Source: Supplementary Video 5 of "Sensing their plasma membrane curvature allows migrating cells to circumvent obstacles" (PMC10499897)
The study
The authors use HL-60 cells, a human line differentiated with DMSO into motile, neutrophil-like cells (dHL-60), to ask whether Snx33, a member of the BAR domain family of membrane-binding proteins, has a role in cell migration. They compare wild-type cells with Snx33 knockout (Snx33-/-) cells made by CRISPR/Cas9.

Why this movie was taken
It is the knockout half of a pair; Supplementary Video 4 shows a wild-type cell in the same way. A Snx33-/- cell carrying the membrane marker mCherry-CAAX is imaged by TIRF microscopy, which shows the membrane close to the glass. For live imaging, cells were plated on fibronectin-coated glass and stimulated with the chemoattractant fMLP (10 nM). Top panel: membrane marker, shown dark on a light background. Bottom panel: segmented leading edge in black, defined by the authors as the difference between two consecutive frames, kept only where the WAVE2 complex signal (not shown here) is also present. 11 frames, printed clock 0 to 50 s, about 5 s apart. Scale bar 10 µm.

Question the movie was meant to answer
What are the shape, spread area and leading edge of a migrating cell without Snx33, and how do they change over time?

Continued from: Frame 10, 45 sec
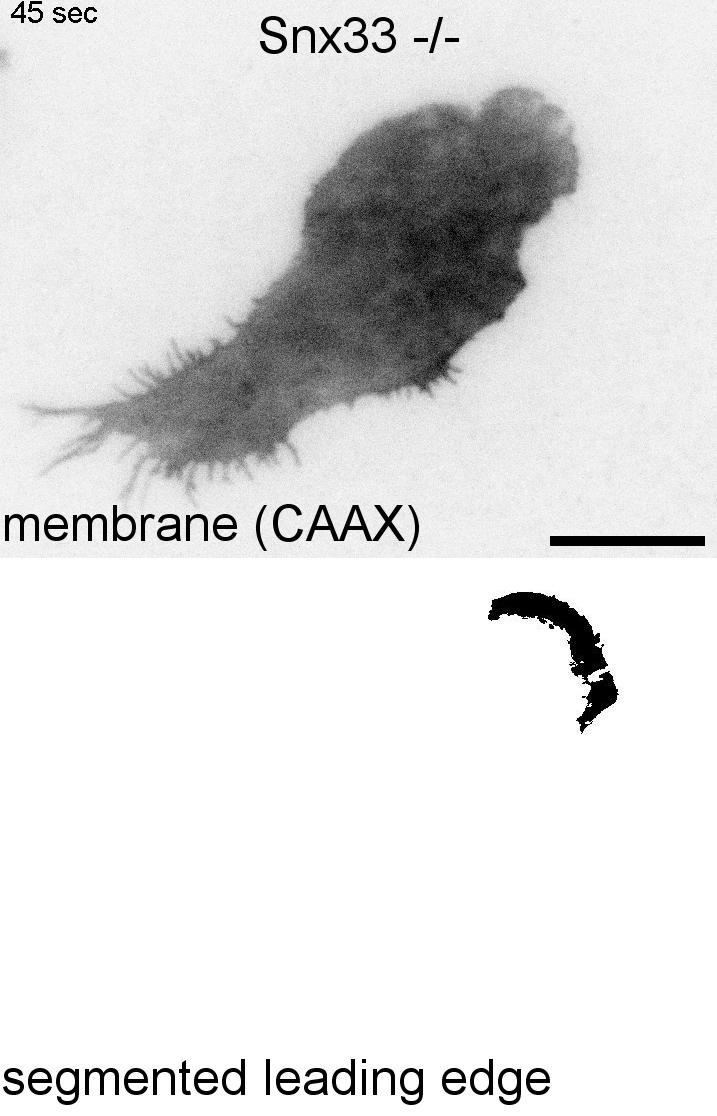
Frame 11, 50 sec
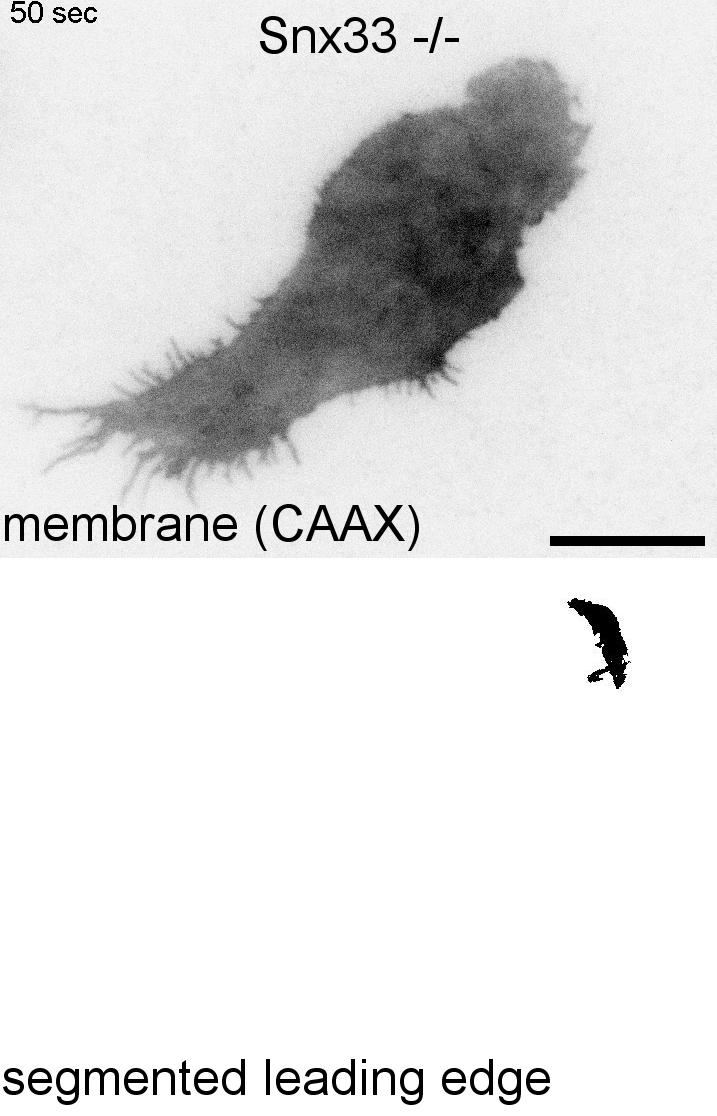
The knockout cell drives its single lobe forward while the neighbouring crown stalls. The lobe's tip gains nearly 2 µm (close to 0.4 µm/s, about as fast as in the interval before), its outer side gains up to about 1 µm with a ragged rim, and the cleft beside it deepens. WAVE2-driven branching is probably concentrated in this lobe, since its new ground fills the crescent masked at 40 s. Its pale CAAX signal still fits thin, newly laid lamellipodium.

Both flanks draw in behind it: the inner flank by about 0.5 µm and the lower concave margin by about 0.6 µm, baring more fibres. The tail's fibre tips hold, so the cell lengthens to about 39 µm and narrows, as expected if actomyosin squeezes the sides before the rear detaches.

The last mask shrinks from about 13 to 7 µm along the outer side and lies wholly outside the cell, so it probably marks growth after the membrane images end. Over 50 s the Snx33-null front stayed polarized and single, while its protruding stretch widened, stalled and then narrowed to one lobe.

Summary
This Snx33-null neutrophil-like cell crawls by pushing out WAVE2-marked lamellipodium while drawing in its sides and rear, probably by actomyosin contraction. Over 50 s its front travels about 12 µm (near 0.25 µm/s).

From 0 to 15 s a broad fan grows at an angle to the rear body, and the WAVE2-positive arc lengthens from about 15 to 24 µm, with gaps. From 20 to 25 s the front nearly stops, gaining about 5 µm² against roughly 16-24 µm² in every other interval, while the rear goes on retracting. From 25 to 40 s protrusion resumes and moves to the stretch between crown and outer shoulder. From 40 to 50 s one lobe advances at up to 0.4 µm/s beside a stalled crown.

Rear fibre tips hold throughout, but the rear body retracts about 4 µm, mostly before 35 s, leaving a fork of fibres. The front keeps its general heading while the rear body swings round by about 20° to line up behind it, so the bent cell ends longer, narrower and straighter. The turn was completed rather than undone. Masks match the next membrane interval up to 15 s and the one after that from 20 s on, as if the pause had been left out of the mask sequence; the last masks probably show growth after the membrane images end.

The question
The knockout cell is polarized throughout: a broad fan on a bent body (0-15 s), a stalled angular front (25 s), then an elongated body with one lobe (40-50 s). Its spread area rises by about 6-9% in the first 15 s (roughly 360 to 385 µm²), dips about 2% in the pause and then holds. The WAVE2-positive edge is longest, about 24 µm, in the 15 s mask, falls to 10-14 µm in later masks and ends near 7 µm.

The paired wild-type cell (Supplementary Video 4) covers about 240-275 µm² by the same measure, so the knockout cell spreads roughly 1.5 times as much. Its leading-edge arc is mostly 7-14 µm, once 19 µm, in the first 30 s, and it advances on a narrow, neck-like front. Its own front also stalls, for about 15 s, and a second protrusion then appears near its rear, so stalling is not peculiar to the knockout. The WAVE2-labelled pair (Videos 6 and 7) shows the same size difference. A larger spread and broader front without Snx33 are what these few cells suggest; proof needs many cells and a rescue.

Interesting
1. The front stalls at 20-25 s while the rear keeps retracting, and spread area dips, yet over 50 s gain and loss nearly balance. Membrane tension limits actin assembly in neutrophils [PMC4900667] and could link the two ends with a delay. I am sure of the stall and unsure of its cause. Test: image membrane and WAVE2 each second while measuring tension, with and without myosin inhibition.

2. The front condenses from a wide arc (15 s) to one lobe beside a cleft (50 s). Active zones may compete for Rac or WAVE2, Rac may be inhibited locally at the front [PMC10553818], or the stalled edge may be held by adhesion or contractility. The change is clear; the mechanism is a guess. Test: image WAVE2 with a Rac sensor in both genotypes, and inhibit myosin.

3. The lower outer shoulder of the fan at 0 s becomes a withdrawing flank bearing fibres by 50 s. Former front may switch to contractile, rear-like cortex while old adhesions persist. I am fairly sure of the withdrawal, less of the switch. Test: image myosin and an adhesion marker together, and vary fibronectin density.

